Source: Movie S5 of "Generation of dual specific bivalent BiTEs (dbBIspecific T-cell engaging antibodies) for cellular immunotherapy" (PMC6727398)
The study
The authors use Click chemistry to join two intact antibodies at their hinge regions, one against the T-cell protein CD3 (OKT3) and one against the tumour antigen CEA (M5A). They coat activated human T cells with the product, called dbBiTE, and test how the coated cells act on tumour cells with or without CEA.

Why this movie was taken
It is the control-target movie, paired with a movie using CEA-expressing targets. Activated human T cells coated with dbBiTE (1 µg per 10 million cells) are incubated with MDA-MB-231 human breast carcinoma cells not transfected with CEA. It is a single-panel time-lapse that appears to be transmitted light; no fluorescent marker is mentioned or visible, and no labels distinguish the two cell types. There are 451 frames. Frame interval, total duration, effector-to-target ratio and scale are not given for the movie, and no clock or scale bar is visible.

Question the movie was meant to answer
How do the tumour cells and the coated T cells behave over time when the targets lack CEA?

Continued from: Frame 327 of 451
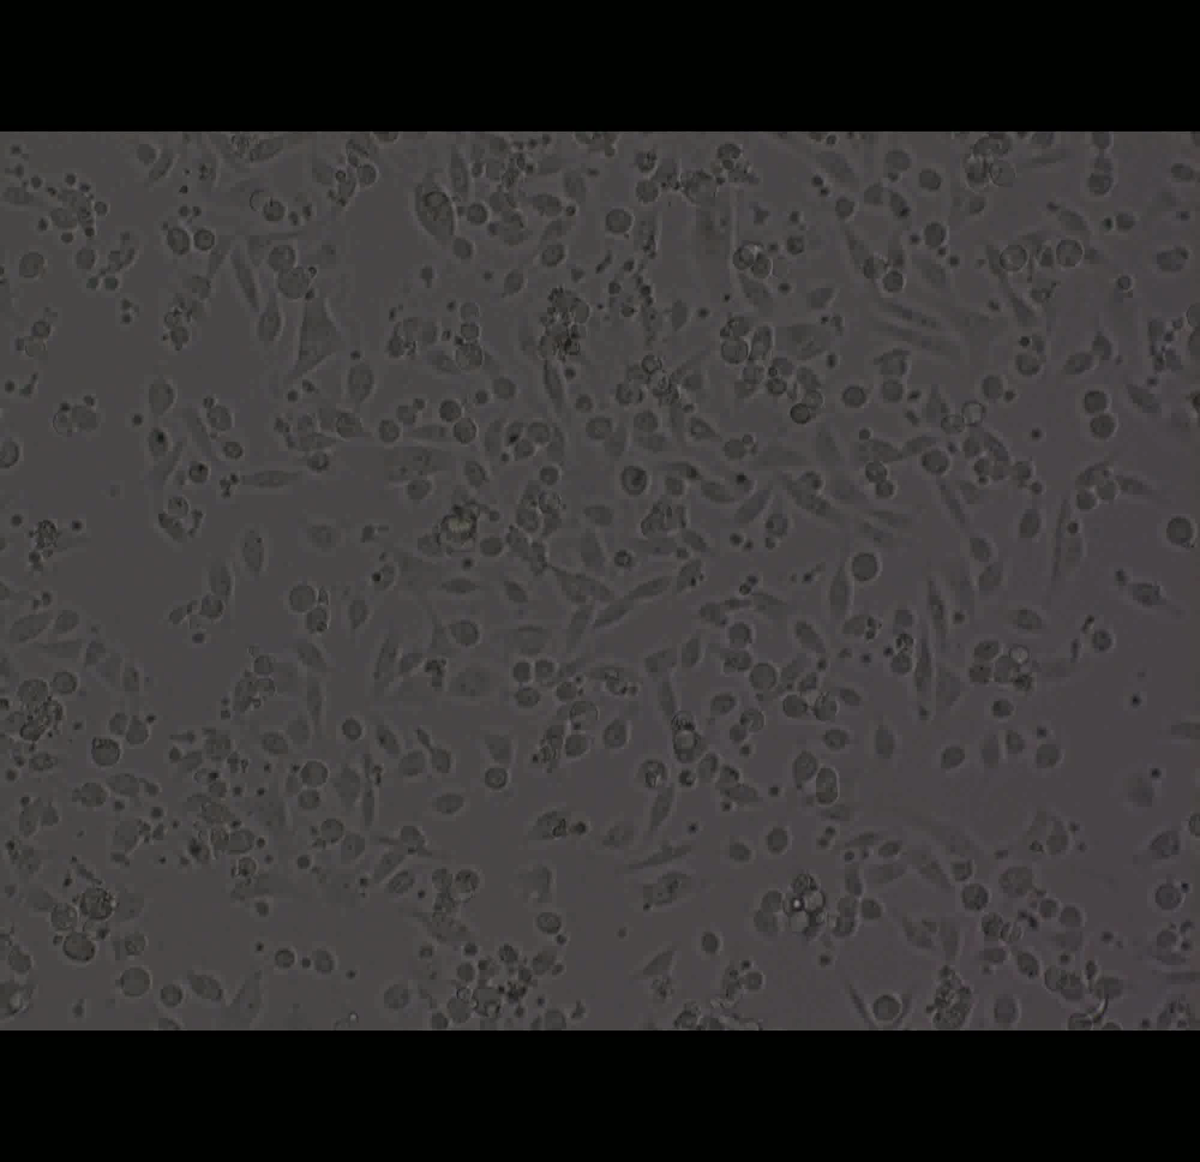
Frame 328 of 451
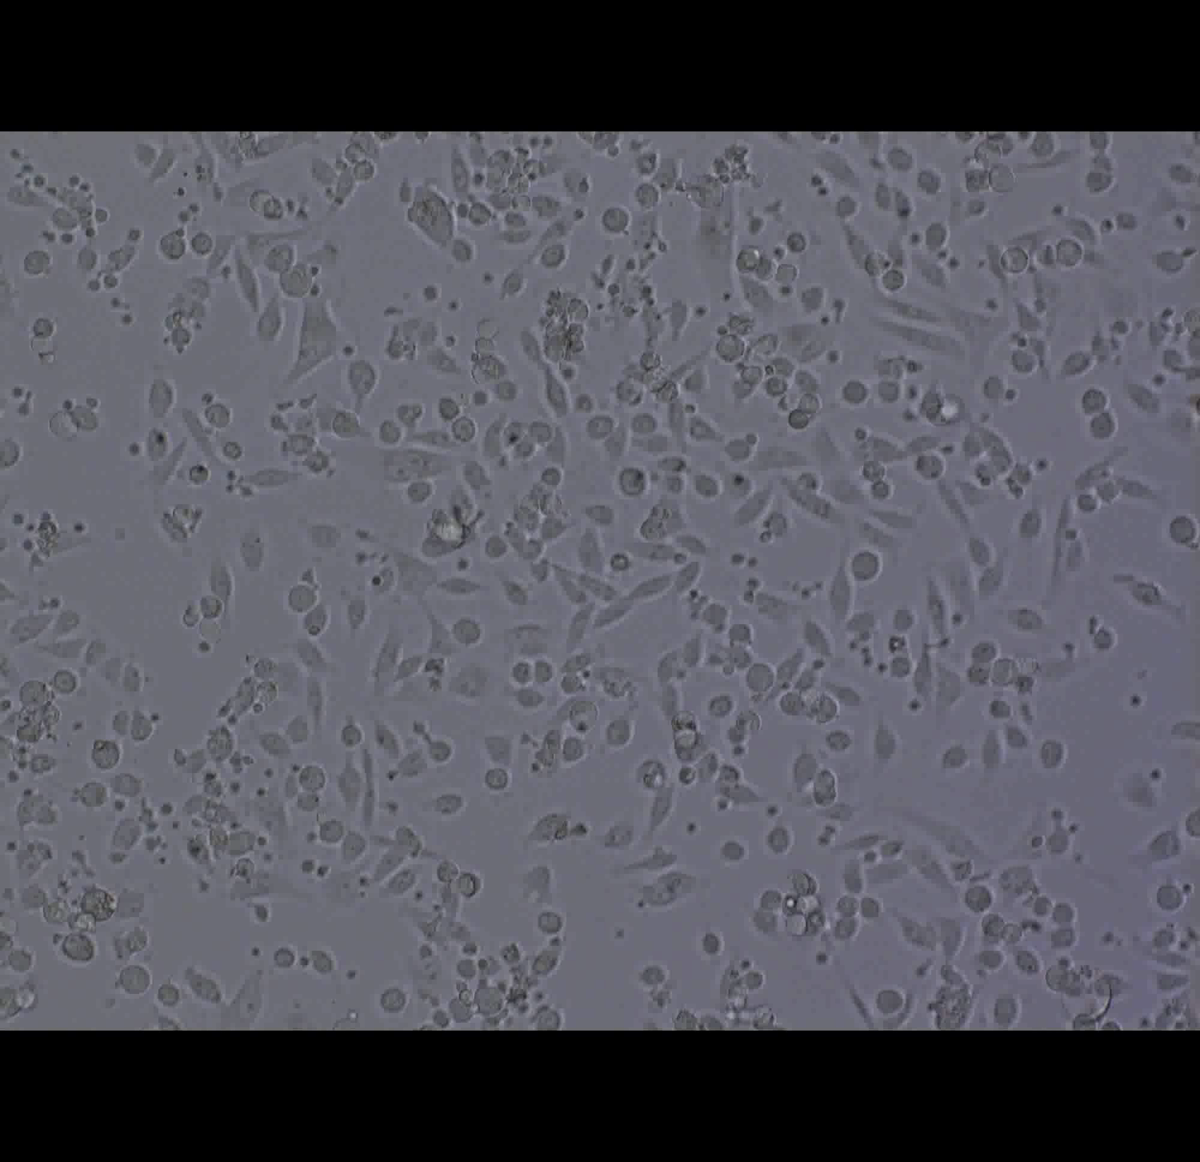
The small cells, probably armed T cells, keep swapping contacts while most tumour cells stay attached, as expected without a CEA bridge. Toward the right, small dark bodies beside an oval cell spread into a loose string. One of the paired vertical spindles shortens, leaving the body at its lower tip detached, while another small elongated body now touches the spindles near their middle. Rear-adhesion release with cortical contraction would explain the shortening, and the spindle shows no sign of blebbing.

Injury continues in scattered cells. The clear vesicle in the nearby cluster dims and loses its crisp edge, suggesting a membrane balloon that ruptured or collapsed. The refractile body left of centre becomes brighter, with dark material folded beside it, and pale, swollen bodies appear on small groups at upper left, above centre and at upper right. Water entry through failing membranes is likely, though brighter imaging may exaggerate it, and the frames do not show whether T cells or tumour cells are swelling.

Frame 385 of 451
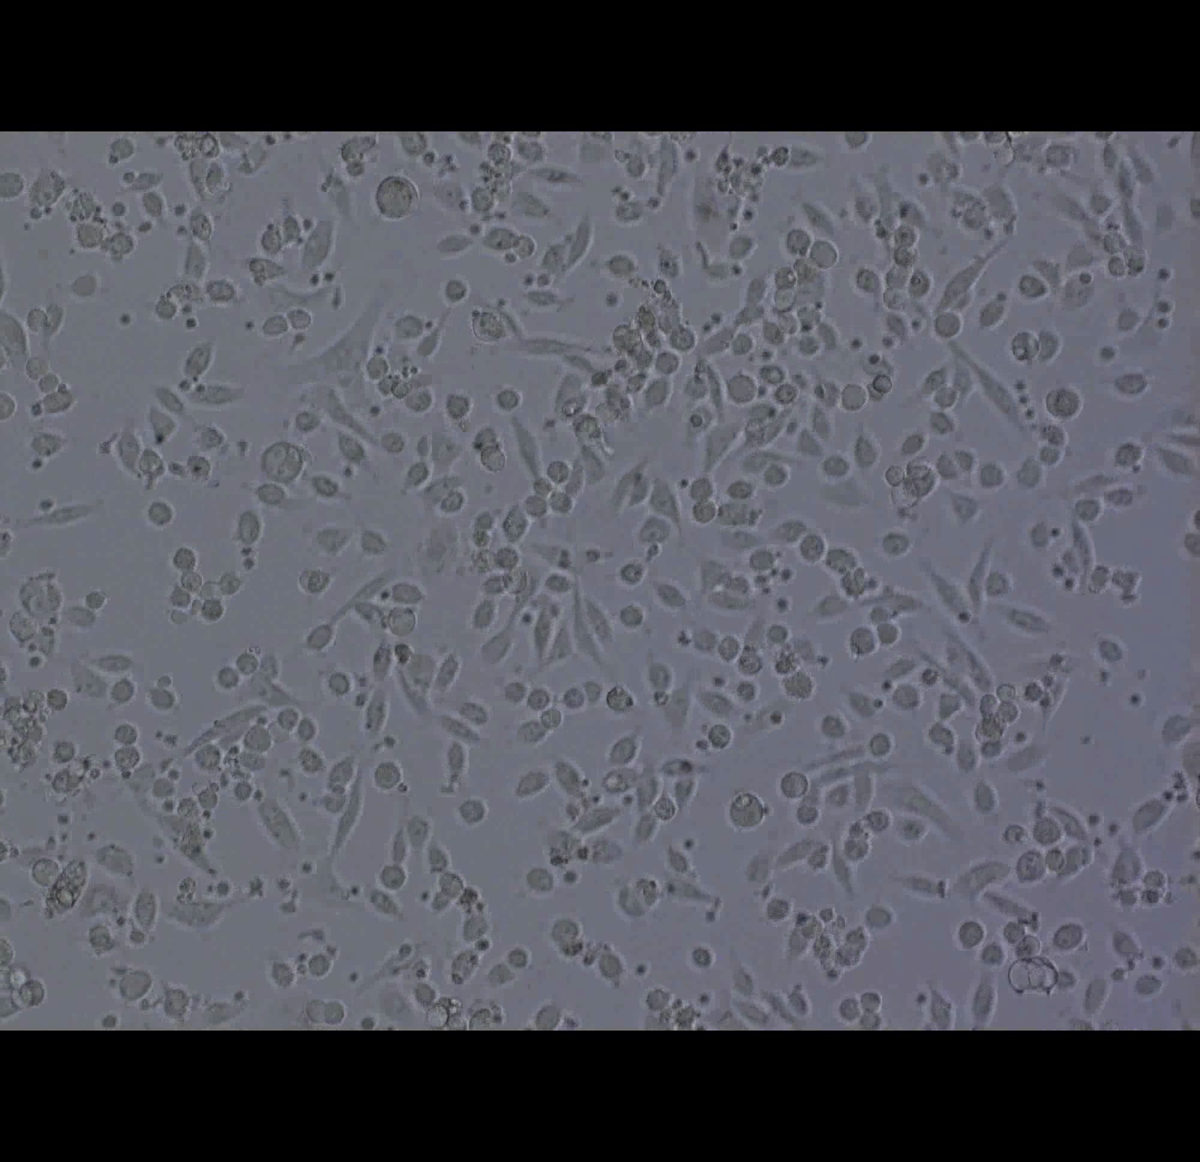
The CEA-negative tumour cells continue to spread and reorganise beside the armed T cells, with no sign of accelerating loss. Below centre, spindles extend and regroup until several form a fan with converging tips, so adhesion and actin-driven polarity still work.

The upper-central aggregate drifts toward the lower right, opening and compacting repeatedly, then fairly quickly becomes a diagonal chain of mostly smooth, round cells with a little granular debris. Much of its coarse texture was therefore crowding rather than death, and its cells are held by reversible adhesion, not by fixed CEA bridges.

Injury remains local. The swollen refractile body left of centre gradually loses its clear balloon and leaves granular material, consistent with membrane rupture and collapse. Thin, empty-looking vesicles occupy the lower-right corner by the end, probably lysed-cell membranes.

Very large round cells, some with internal vesicles or lobes, now stand out at upper left and below centre. Mitotic arrest, multinucleation after failed cytokinesis, or early swelling could produce them.

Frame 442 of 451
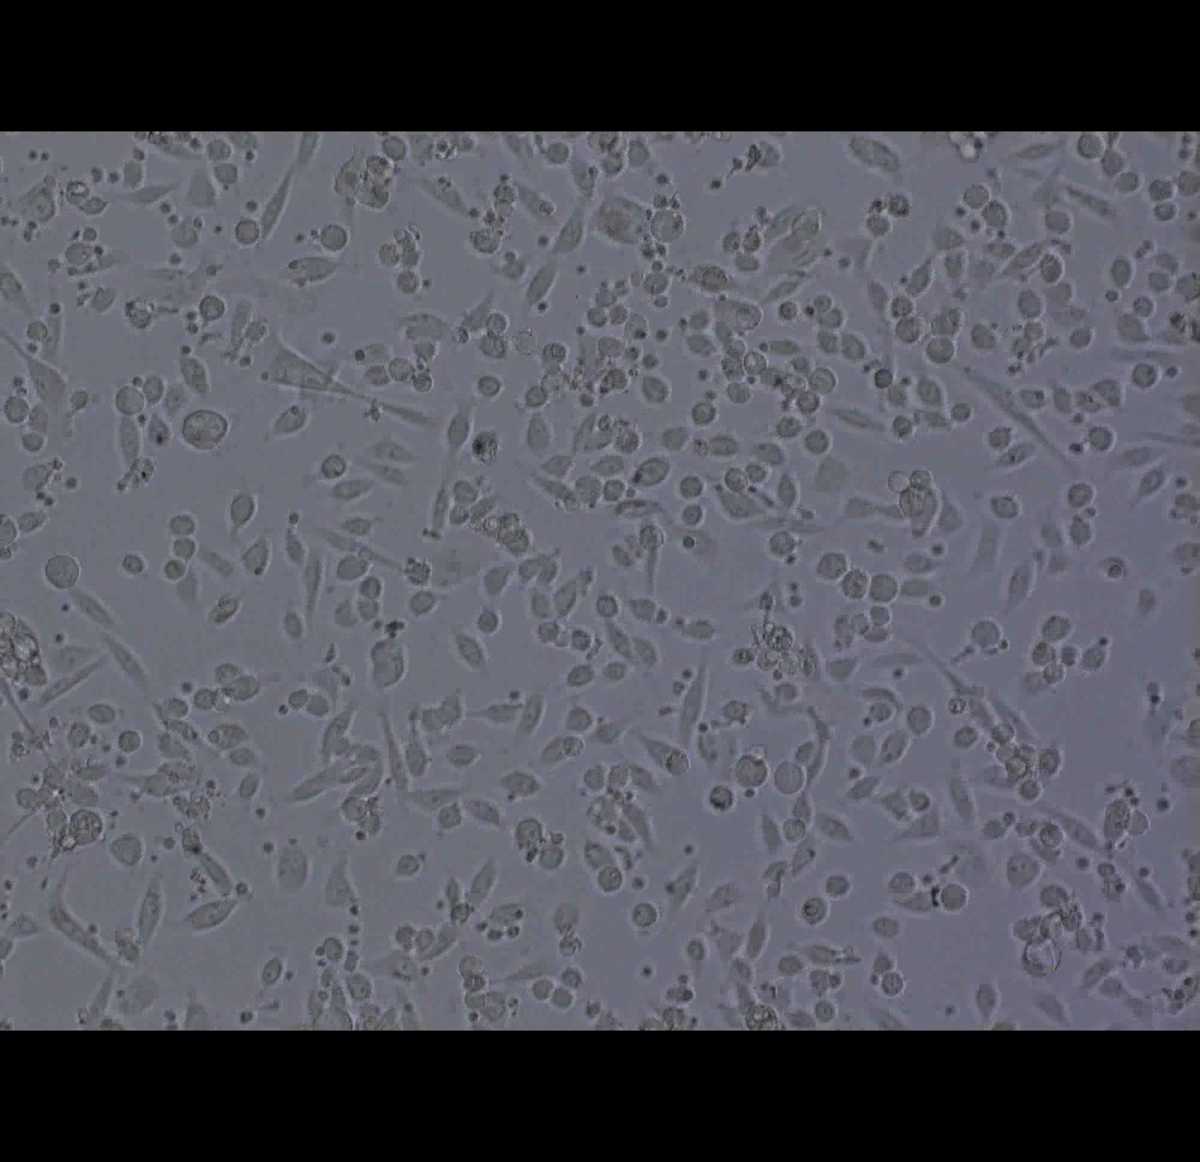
The CEA-negative tumour cells are still attached and migrating near the end of the movie, while individual cells continue to die. At upper left, the broad, thin cell sends out a long process, then gradually narrows to a triangular body with long, thin extensions, as lamellar retraction and renewed polarisation would produce. The fan of spindles below centre loosens and scatters, and the upper-central chain breaks into shifting groups, so contacts remain reversible.

The very large round cells diverge. The lobed one at left spreads briefly into a pear shape, rounds again and does not divide, and the vesicle-bearing one below centre also persists with small cells touching it; both favour multinucleation over rapid lysis. The one at upper left stays smooth for most of the interval, then boils with blebs for several frames and settles into a cluster of several rounded bodies. Multipolar division like that seen earlier left of centre would explain this, but apoptotic fragmentation, or neighbours crowding over it, could look similar.

Left of centre, a small dark body sits wedged between two touching round cells; the paler cell then loses its outline and a dark, granular mass remains, so one probably died there after long contact. A knobbly clump also builds right of centre. If the wedged body is a T cell, low-level CEA-independent killing is possible, but scattered loss still argues against CEA-directed clearance.

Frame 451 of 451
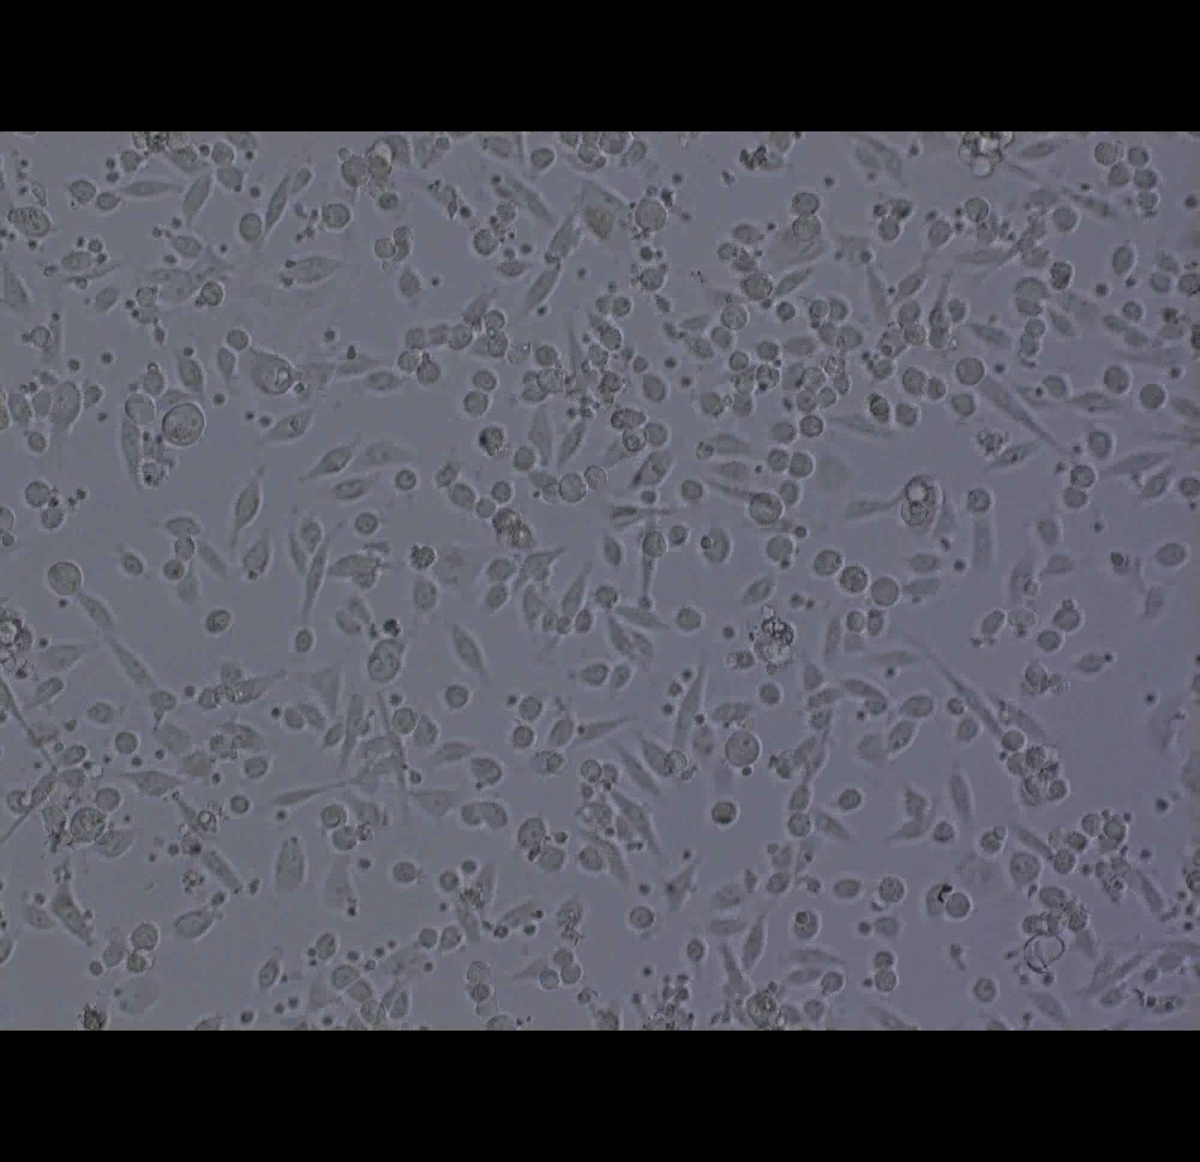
The CEA-negative tumour cells finish the movie largely attached and still reshaping, with scattered death and no collapse of the culture, as expected if the dbBiTE's M5A half had nothing to bind. At upper left, the triangular cell quickly withdraws its long extension and contracts into a compact body with a clear vacuole, through adhesion release and actomyosin contraction or early injury. Right of centre, a flattened, angular cell gradually rounds up smoothly, probably entering mitosis, although no division follows before the end.

Farther right, clear round bodies perched on a tumour cell become one sphere lying within its outline. Entosis, a large vacuole or simple overlap could explain this. Nearby, a small, dark cell turns persistently lumpy, probably blebbing as it dies, and the knobbly clump becomes more granular.

The large, lobed cell at left persists, which still favours multinucleation. Without labels or death markers, low-level CEA-independent killing remains possible.

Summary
The dbBiTE holds CD3 on the activated T cells with its OKT3 half, leaving its M5A half to grip CEA. These MDA-MB-231 cells were not given CEA, so no CEA bridge should form to cluster CD3 and aim perforin and granzymes at them. No frame interval is given, so times are frame numbers. Tumour cells began as a mix of round and spindle shapes with open substrate between them (frame 1). Two round cells probably divided (by frames 88 and 95), the second with a small, T-cell-sized body on its surface. A large round cell left of centre split into at least three (frames 185–199), and its daughters flattened. Small motile cells, probably T cells, formed and broke contacts throughout, and aggregates opened and regrouped, consistent with reversible adhesion. Spindle cells were plentiful by frame 214, extended into gaps by 315 and remained widespread at 451. Death stayed scattered: a cell at lower left ballooned and collapsed (frames 175–200), an oval cell near the centre ballooned (frames 228–254), and a cell left of centre became a dark, granular mass (about frame 420). Several apparent deaths proved to be stacked or crowded cells, or blur.

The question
Partly answered. The CEA-negative tumour cells stayed largely attached, kept spreading and migrating, and probably divided, while the armed T cells appeared to touch and release them without clearing them. Comparing frame 1 with frames 254, 326 and 451 shows this best: elongated, adherent cells become more widespread and no wave of loss occurs. The paired movie with CEA-expressing targets looks very different: its cells draw together into compact, granular clusters and open substrate grows. Separately resolved, tumour-sized round bodies, counted automatically, rise here by about a quarter between frames 80–86 and 440–451 (about 146 to 182), whereas there they fall by about half (about 65 to 29), through clustering as well as death. That contrast supports CEA-directed attack, though it is one field each and spread cells are counted poorly. Scattered lysis or blebbing here (frames 254, 328, 442, 451) shows that death was not absent. Without cell labels, death markers or a tumour-only control, spontaneous death and low-level CEA-independent killing look alike.

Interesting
1. One large round cell split into at least three bodies (frames 185–199), two of which then seemed to rejoin (about frame 202). Very large, lobed or vesicle-bearing round cells persist late (frames 385–451), and one at upper left blebbed violently and became several rounded bodies (frames 426–442). Tripolar mitosis with failed cytokinesis would link these; MDA-MB-231 cells often carry extra centrosomes (PMC12121739), and tripolar division with cytokinesis failure occurs in MCF10A mammary cells (PMC13325660). Confidence: moderate to high for the first division, low to moderate for the link. Test: image H2B-labelled tumour cells with a membrane marker, with and without T cells.

2. A clear round body lies inside a tumour cell below centre as it rounds up (frames 315–328), and at frame 451 similar bodies appear inside one tumour cell right of centre and another at upper left. Entosis, engulfed T cells, vacuoles or overlap are possible. Confidence: low. Test: label the two cell types separately, take confocal stacks and inhibit ROCK.

3. Round cells cluster and disperse repeatedly (frames 214–254) here, whereas clusters in the paired CEA-positive movie compact and last. Most of the clustered cells are tumour-sized, so they are probably loosely attached tumour cells with T cells among them. Without CEA, contacts may rest only on integrins such as LFA-1 binding ICAM-1; with CEA, the dbBiTE may hold them fast. Confidence: moderate for the contrast, low for the cause. Test: label each cell type, measure contact times with uncoated and dbBiTE-coated T cells on both targets, and block LFA-1.

